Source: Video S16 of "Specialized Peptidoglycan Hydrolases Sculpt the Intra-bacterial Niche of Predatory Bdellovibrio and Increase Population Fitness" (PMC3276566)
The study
The authors study two genes of the predatory bacterium Bdellovibrio bacteriovorus, bd0816 and bd3459, which encode proteins resembling PBP4 peptidoglycan-cutting enzymes. They use gene deletions, time-lapse microscopy, enzyme assays, a crystal structure and expression in E. coli to ask what these proteins do.

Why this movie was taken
It belongs to a set in which E. coli TOP10 makes Bd3459 from an arabinose-inducible plasmid, as wild-type protein or as an S70A variant (predicted active-site serine changed to alanine), on ordinary YT or osmotically supporting M-medium (0.23 M sucrose) agarose pads. This one is S70A on M-medium. No Bdellovibrio are present. Greyscale transmitted-light time-lapse (probably phase contrast) with no fluorescent marker; cells look dark on a grey background. Single panel, no printed clock. It covers 0 to 6 h after adding 0.2% L-arabinose; the methods give 2.5 min imaging intervals, but the file has 50 frames, about 22 distinct, so spacing here is uncertain. Scale bar length not stated for this movie.

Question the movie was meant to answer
What happens to the shape, size, number and integrity of E. coli cells over time when the S70A variant is induced on this medium?

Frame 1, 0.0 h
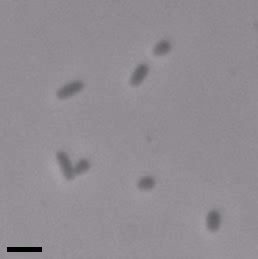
These E. coli cells hold their rod shape because a peptidoglycan sacculus, glycan strands cross-linked by short peptides, resists the outward push of turgor. To grow, a cell must cut some cross-links while synthases insert new material, so cutting and building have to stay in balance. PBP4-type enzymes do part of this cutting, using an active-site serine to attack peptide bonds in the wall. Here arabinose has just been added to switch on plasmid-borne Bd3459 in which that serine is replaced by alanine. If the protein harms the wall by catalysis, S70A should leave the cells growing and dividing as rods; if its mere production or export is harmful, shape or integrity should still suffer. The sucrose in M-medium lowers the net turgor load, so a cell with a weakened wall could round up and survive rather than burst.

At time zero little or no induced protein should have accumulated, so this is the baseline. Seven separate cells are present, two of them touching in a V, perhaps recent sisters. All are uniformly dark with smooth outlines, suggesting intact, filled cytoplasm. They range from clear rods to short, plump ovals, so stubbiness at the start, probably reflecting growth state or tilt, cannot be blamed on induction.

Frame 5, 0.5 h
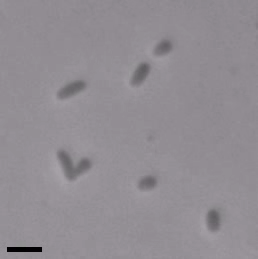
The cells have begun to elongate slowly, so their wall-building machinery is working after transfer to the pad. All of them appear to take part: rods and short ovals alike have lengthened, by up to about a tenth, while width changes by only a few per cent, as expected if new peptidoglycan goes into the side wall while the sacculus holds the diameter. All seven cells remain dark and smooth-edged, and none has divided, bulged or lysed.

The gain comes as a single early step, after which the same image is held, so neither a rate nor a growth arrest can be read from it. A slow start would fit cells adapting to the pad, its nutrients or its sucrose. The arabinose promoter does not switch on in all cells at once: in single-cell work with a single-copy reporter, the wait for the first transcript varied widely and averaged about 50 minutes (PMC3711423). Some cells may therefore have made little S70A protein by now, and this movie does not report its level. The lack of damage cannot yet separate a harmless variant from one still accumulating.

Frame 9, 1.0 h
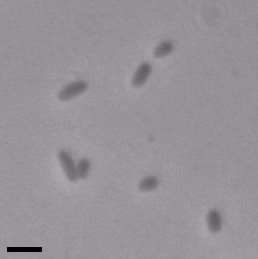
The cells' walls still hold their rod or oval shape, and the clearest event is that the touching pair has rearranged. The shorter cell has swung toward its longer neighbour, closing the V from about 70° to about 45°, with their lower ends still in contact, while the longer cell has barely turned. This freedom to pivot suggests two complete cells rather than one still joined by a rigid septum. On agar, sister E. coli commonly slide alongside each other after division, through their interaction with the surface (PMC2818839); here growth against the pad or passive settling could have supplied the push, and the movie cannot tell which.

Growth is otherwise slight. The isolated rod and the central oval look a little under a tenth wider, with edges about as sharp as before, so a small real thickening is possible; it is far from rounding. All seven cells remain dark and smooth-edged, with no division or lysis. In the companion movie of wild-type Bd3459 on the same medium, separate cells are already swelling and rounding at this point in the sequence, although they too had grown only slightly. The intact shape here is therefore early evidence that S70A lacks that effect, if it is made to a similar level.

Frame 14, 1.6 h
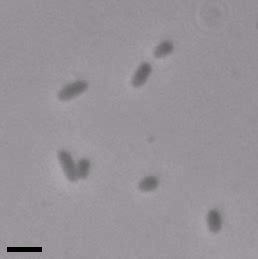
The cells show no resolvable growth or rearrangement, but this says little about their physiology, because the interval most likely shows one held image. All seven keep the same length, width and arrangement, the touching pair keeps the same narrowed V of about 45°, and none constricts, divides, rounds up or loses its dark contents. Neither a growth arrest nor an end to the pair's pivoting can be inferred.

The only safe reading is that the cells captured in this image still have intact, rod-like walls. They remain early in a slow start, which could reflect the state of the culture, transfer to the pad, sucrose, or a burden from making S70A. Sucrose is unlikely to be the whole cause, since S70A cells on ordinary YT in the companion movie also start slowly. Stable walls fit a harmless variant, with its protein level still unknown.

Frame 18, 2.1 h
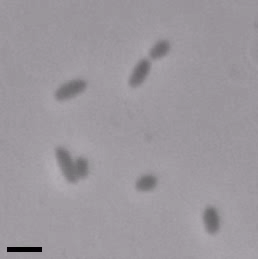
The cells have elongated more than in the earlier steps, so wall synthesis and the cutting that makes room for it are working together at a growing pace. The longer cell of the touching pair, both upper cells and the plump cell at lower right have each gained about 13 to 16% in length, and the isolated rod and central oval somewhat less. Apparent width has also risen, by roughly 7 to 16% in the two best separated cells. Slightly softer edges explain part of this at most, so the cells are probably thickening modestly as growth picks up. They remain rods and smooth ovals.

The pair has closed further, from about 45° to about 25°, because the shorter cell has swung again toward its neighbour; it has barely lengthened, so growth is uneven between individuals. The two upper cells now nearly meet pole to pole, probably because growth extended them into the gap, with a small shift in position.

This growth makes a heavy burden from S70A less likely. Two hours after arabinose by these labels, all seven cells remain intact and dark, without rounding or lysis, and none has visibly divided. That fits a harmless variant, with its protein level still unknown.

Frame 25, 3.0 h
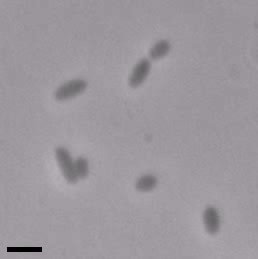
The cells show no resolvable growth or shape change over this interval, most likely because one image is being held. All seven keep their length, width and position, the touching pair holds its narrow V, and the two upper cells still meet pole to pole without further displacement. Nothing has constricted, bulged, rounded or lost its dark contents.

The stillness therefore gives no evidence that the recent growth was only a brief spurt, nor that S70A has slowed the cells. What can be said is that, in the state last captured, walls were holding against what turgor the cells have while the cells were lengthening. In the companion movie of wild-type Bd3459 on M-medium, separate cells are already nearly spherical at this stage of the sequence. The persistence of rods and ovals here therefore fits a variant that does not damage the wall, although equal protein levels have not been shown.

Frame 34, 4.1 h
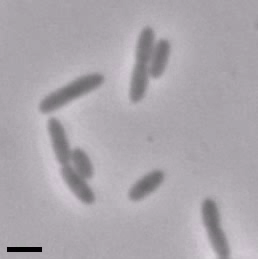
The cells are leaving their lag and growing as rods, with each new image showing a larger step. At about 3.1 h they have lengthened by roughly 15 to 35%; the pair's shorter cell has swung nearly parallel to its neighbour, and the upper cells have begun to overlap. By 4.1 h most are about 1.8 to 2.7 times their length at 3.0 h. The isolated rod has roughly doubled without a clear constriction, and the central oval has become a clear rod. Width rises slightly at 3.1 h and then holds or narrows, so new wall is going mainly into length. The pair's shorter cell lags, gaining about half its length.

Division has begun too. The pair's longer cell is now two rod-shaped halves meeting at a sharp notch and bend, probably separating sisters. The longer upper cell has a mid-cell waist, suggesting septum formation. The lower-right cell also has a waist, but it extends out of view, so mid-cell cannot be confirmed. The upper cells have slid side by side as they lengthened.

The slow start now looks like a reversible lag rather than a lasting S70A burden. S70A cells on ordinary YT show a similar accelerating start, so sucrose need not be its main cause. Nothing has rounded or lysed; such active growth is a stronger sign that S70A is tolerated, though its level remains unmeasured.

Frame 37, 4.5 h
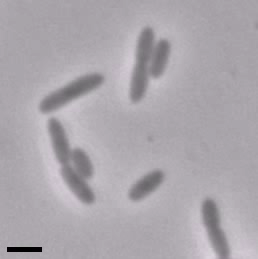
The cells show no resolvable growth, further division or loss of integrity over this interval. Every rod keeps its length and width, the two sisters of the divided pair member stay joined at the same bend, and their shorter neighbour remains a small, smooth-edged cell. The waist of the longer upper cell looks fainter, but its outline has not otherwise changed, so this is more likely image compression than a septum being undone.

Cells that had just roughly doubled in length are unlikely to halt together without even a small displacement, so these are probably repeated images and not evidence of a growth arrest or of a late toxic effect of S70A. They therefore add little to the evidence that the variant is tolerated.

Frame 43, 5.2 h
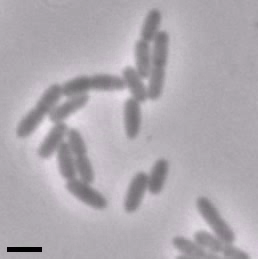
The cells are now growing and dividing actively: the six lineages fully in view have each extended their total length about 1.6- to 1.9-fold and split into short rods no wider than before, so side-wall extension, septum building and separation are all working. The isolated rod has become two end-to-end pairs, each with a mid-pair constriction. The longer upper cell has probably given four cells, and its neighbour a still-joined pair. The central rod has become two. The two halves of the pair's longer cell have probably each divided again. The pair's lagging shorter cell has also divided, so its delay was temporary. Growth against the agarose has pushed these families into contact, with poles slipping past each other into bent chains. The lower-right group now includes several rods, some perhaps growing in from outside view.

This much change in a single new image supports the view that the earlier pause was a held image; a growth rate still cannot be trusted. After about five hours, no cell has rounded, bulged or lysed. Wild-type Bd3459 on the same medium, in the companion movie, instead leaves large, rounded to irregular bodies by this point. The contrast is good evidence that the damage needs the active-site serine, provided S70A is made at a comparable level, which neither movie reports.

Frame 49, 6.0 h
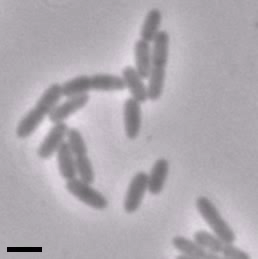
The cells show no further growth, separation or shape change over this interval. Every rod keeps its length and contacts, and the still-joined pairs keep the same constrictions. Since these families had just been growing and dividing, this is most likely a held image and not a late arrest.

The final state still answers the question. Leaving aside the lower-right group, which is cut off by the edge of view, six starting cells have become about 18 rod-shaped bodies, counting joined sisters separately. All are dark and smooth-edged, with none rounded or lysed. Sucrose could protect weakened cells from bursting, so survival alone proves little, but the kept rod shape and repeated division argue against serious wall damage. The companion movies strengthen this: wild-type Bd3459 makes cells round and swell on M-medium and swell, bleb and burst on YT, whereas S70A cells keep dividing as rods even on YT, without the added sucrose. The shape loss therefore probably requires the catalytic serine, if S70A accumulates to a similar level; protein level is not reported in any of these movies.

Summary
E. coli keeps its rod shape by balancing peptidoglycan synthesis against cutting while the sacculus resists turgor. Bd3459 is a DD-endopeptidase that cuts peptide cross-links (PMC4686830), but this variant lacks its predicted catalytic serine. The file holds seven distinct images, each shown for many frames, so growth appears in jumps and label times could be off by up to about an hour. From 0 to 3.0 h all seven starting cells stayed intact and lengthened by smaller early steps, then a larger one. Meanwhile the touching cells pivoted from a V of about 70° toward parallel, suggesting that they were already separate. Growth accelerated from image to image: after a further step at about 3.1 h, most cells were about 1.8 to 2.7 times their 3.0 h length by 4.1 h. One had divided into still-touching halves, and others had waists. By 5.2 h, six lineages had made about 18 rod-shaped bodies, some still joined, and growth had pushed families into bent chains. Stillness between these images reflects held frames. The cause of the lag is not shown. S70A cells on ordinary YT lag similarly, and E. coli recovers volume from smaller sucrose shocks largely within 15–20 min (PMC3325977), so culture state or transfer to the pad probably matters more than sucrose.

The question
After S70A induction on M-medium, cells elongate, stay rod-shaped, divide repeatedly and remain intact. Apparent width rises by up to about 40% in well-separated cells as growth picks up, then falls back in the daughters; none becomes round, bulges or lyses. Excluding the cropped lower-right group, six cells become about 18 bodies by 5.2 h, counting joined sisters separately. The movie answers the descriptive question clearly: 0.0 and 3.0 h show intact baseline and lag cells, 4.5 h elongation and early division, and 6.0 h the multiplied rods. Rates remain uncertain. Mechanism needs the companion movies: wild-type Bd3459 already rounds separate cells on M-medium by the third image and makes cells swell, bleb and burst on YT, while S70A cells divide as rods on both media. This supports harm that requires the serine and shows that sucrose is not what keeps S70A cells whole. Protein level and export in these cells remain unmeasured.

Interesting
1. Lag exit is uneven, and starting length does not fully predict it. By 4.5 h the three longest cells had lengthened about 2.5- to 3.4-fold and three short ones about 1.7- to 2.4-fold, but the short, plump lower-right cell had more than tripled. Different regrowth times are known in E. coli leaving stationary phase (PMC4822139); plasmid burden is another possibility. Confidence is moderate, because few cells are visible and some may have been tilted. Track many lineages with a growth reporter and plasmid-copy label, with empty-vector and uninduced controls.

2. Division may trail elongation after the lag. The isolated rod reached about twice the length of many final rods without a clear constriction at 4.5 h, then formed two constricted pairs by 5.2 h. Other cells of similar or greater length were already constricted or divided, so this may be ordinary variation. Confidence is low. Image FtsZ and nucleoids at verified intervals, with and without sucrose.

3. Several sisters stay in end-to-end or bent chains, whereas on LB agar about 95% of daughter pairs in one K-12 strain slid side by side (PMC2818839). Slow septal splitting, perhaps from inactive Bd3459 occupying peptidoglycan, or a different grip on the pad could cause this. S70A on YT also shows some end-to-end pairs, so sucrose is not required. Contact is certain; delayed separation is a low-confidence guess. Label membranes and new peptidoglycan, and compare separation times with empty vector.

